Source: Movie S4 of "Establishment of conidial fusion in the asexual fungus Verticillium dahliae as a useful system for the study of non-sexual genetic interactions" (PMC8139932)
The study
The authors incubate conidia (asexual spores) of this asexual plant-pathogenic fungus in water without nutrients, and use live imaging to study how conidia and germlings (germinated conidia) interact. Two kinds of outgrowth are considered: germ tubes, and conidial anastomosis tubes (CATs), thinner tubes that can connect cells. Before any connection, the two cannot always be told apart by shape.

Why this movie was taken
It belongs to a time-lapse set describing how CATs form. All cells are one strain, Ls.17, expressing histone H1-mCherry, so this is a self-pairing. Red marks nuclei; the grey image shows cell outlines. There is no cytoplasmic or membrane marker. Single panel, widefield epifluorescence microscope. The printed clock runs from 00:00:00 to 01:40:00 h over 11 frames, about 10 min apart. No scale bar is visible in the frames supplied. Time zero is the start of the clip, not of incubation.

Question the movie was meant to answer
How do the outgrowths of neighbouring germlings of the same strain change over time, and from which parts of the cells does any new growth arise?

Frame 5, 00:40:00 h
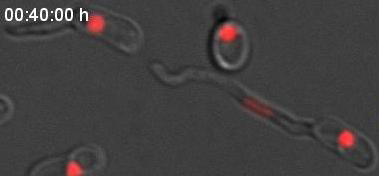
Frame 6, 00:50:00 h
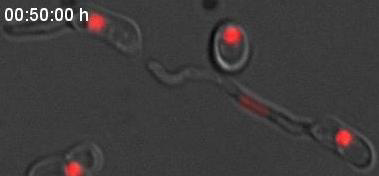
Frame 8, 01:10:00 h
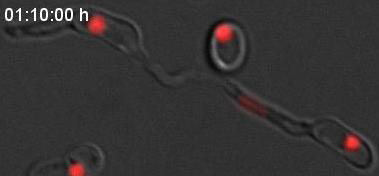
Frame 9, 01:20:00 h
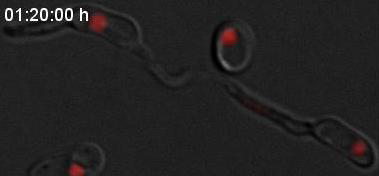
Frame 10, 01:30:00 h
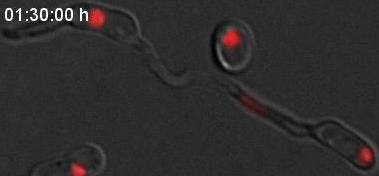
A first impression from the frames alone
The receiving conidium makes a new outgrowth only once the partner tip is close. Seen: the facing pole is blunt from 00:00 to 00:50, while the partner's tip creeps closer. The notes record a faint taper at 01:00, and by 01:10 there is a distinct neck in line with the tip. The neck appears at the pole opposite the existing tube, and the long tube's bends hardly move, so the conidium probably supplies most of the final closing growth. Established: reciprocal signalling and homing occur in Neurospora germlings. Inference: the approaching tip locally induces a second polarity site in an already germinated conidium, so the two partners contribute at different times (a slow approacher, then a late responder). Variable focus and 10 min sampling leave open a small tip extension or a neck that was previously out of focus.

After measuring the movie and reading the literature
A waiting spore makes a neck toward an incoming tube
In one filmed pair of fungal spores, the rounded end of the second spore grew a short neck after the first spore's tube had come near, which fits the "peg" response the authors already describe in another movie.

Untested first: nothing here shows that the approaching tip causes the response. That would need many isolated and approached germlings, z-stacks and mutants, which these movies do not contain.

In this self-pairing one germling sends a long bent tube toward the rounded end of a second germling's conidium, which already has a tube at its other end. In this 1 event the facing pole is a closed outline early on, begins to extend by 00:50, is faintly tapered at 01:00 and is an open funnel at 01:10. Edge signal in the gap is at background through frame 6, borderline in frame 7, and above the 99th percentile of background from frame 8.

From frame 6 to 8 the conidium's edge moved about 10 px at all four thresholds, while the tube tip did not advance and neither cell body drifted relative to the other. So the conidium supplied the new growth in that interval. The remaining gap depends on threshold (0.5 to 11.5 px), so the moment of contact is not known. With the scale inferred from Fig. 3 the gap at frame 6 was about 1.2-1.7 um.

Focus is the main worry: a known tube stretch fades nearly to background late in the movie. But the pole is closed in the sharpest frame, and frame 6 is as sharp as later frames that show the neck. The change is probably real.

A late peg is also clear in Movie S2, 1 of 5 other movies. S3 is tip-to-tip, S5 and S6 start too late, and S1's bridge is ambiguous. Two S1 germlings keep rounded free poles.

Two results speak against a wider claim. In S2 a second outgrowth starts at a conidium's free pole with the partner about 6 um away, so "only once the partner tip is close" is not supported. Also in S2 the approaching tip keeps moving while the peg forms, so its pause here is not general.

The source paper already names this response: in type I fusion a peg is induced in the receiving cell shortly before fusion. It cites the present movie for another point, so this is most likely an unlabelled case of a reported class. Fusarium work reports one- and two-sided CAT fusion, and Neurospora work reciprocal signalling. What is left as new is the position of one neck, at the pole opposite an existing tube. The observation stands; the cause is open; the novelty is small.

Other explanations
1. Second outgrowth of the conidium's own accord, or started by a longer-range cue, that happens to face the tip: about 15%. For: the S2 free-pole outgrowth at about 6 um, and some S1 conidia that carry two outgrowths. Against: timing, alignment, and 2 of 2 followed S1 free poles staying rounded. Not excluded.
2. Neck already present but out of focus before 01:00: about 6%. For: single widefield plane, focus drift, a known tube stretch that fades, and better focus on the conidium wall in frame 8 than in frame 6. Against: pole closed in the sharpest frame; frame 6 as sharp as frames 9-11 where the neck shows.
3. Tip extension alone closes the gap: about 3%. Against: no tip advance in frames 6-8 at any threshold and a funnel widest at the conidium. A few px of tip growth is not excluded.
4. Pulling after adhesion: about 1% for onset. In frames 9-11 the conidium wall moves up to 9 px upward and the bend 2-4 px downward, so later lengthening may be stretch.

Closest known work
Nearest: PMC8139932 (source, opened): type I peg, same species, same isolate Ls.17 in S2. What is left as new: only the placement of one such neck at the conidial pole opposite an existing tube, and a rough distance at onset.
PMC5937734 (Fusarium oxysporum, opened): of 46 events, 80% had two CATs growing toward each other, 20% had one growing to a spore or germ tube; maximum initial distance about 8 um. No delayed peg in passages read.
PMC13075794 (Neurospora EOP-1, opened): reciprocal signalling, coordinated when a second germling is close. Molecular; no late peg in passages read.
PMC10522335 (opened): hyphae lacking SofT at tips can still fuse if other hyphae induce it. Hyphae, another species.
PMC3068686 (opened): fusion hyphae arise as branches and grow toward one another or other hyphae.
PMC4383479 and PMC8385987: opened, no match in passages read. PMC3271119: seen in search only.

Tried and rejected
Registration on the resting spore and on nuclei: both move. Registration on the whole receiving conidium: locked at zero shift, probably on the clock text. Registration of its right wall before frame 4: correlations only 0.39-0.48, so early conidium positions are not drift-corrected. Edge values in frame 7 scatter too much to use. Tube skeleton length was too noisy (27-48 px). S1's late bridge (frames 47-52): which cell made it cannot be told. An earlier version of this report used "10 of the last 10.5 px"; dropped because it holds at one threshold only.

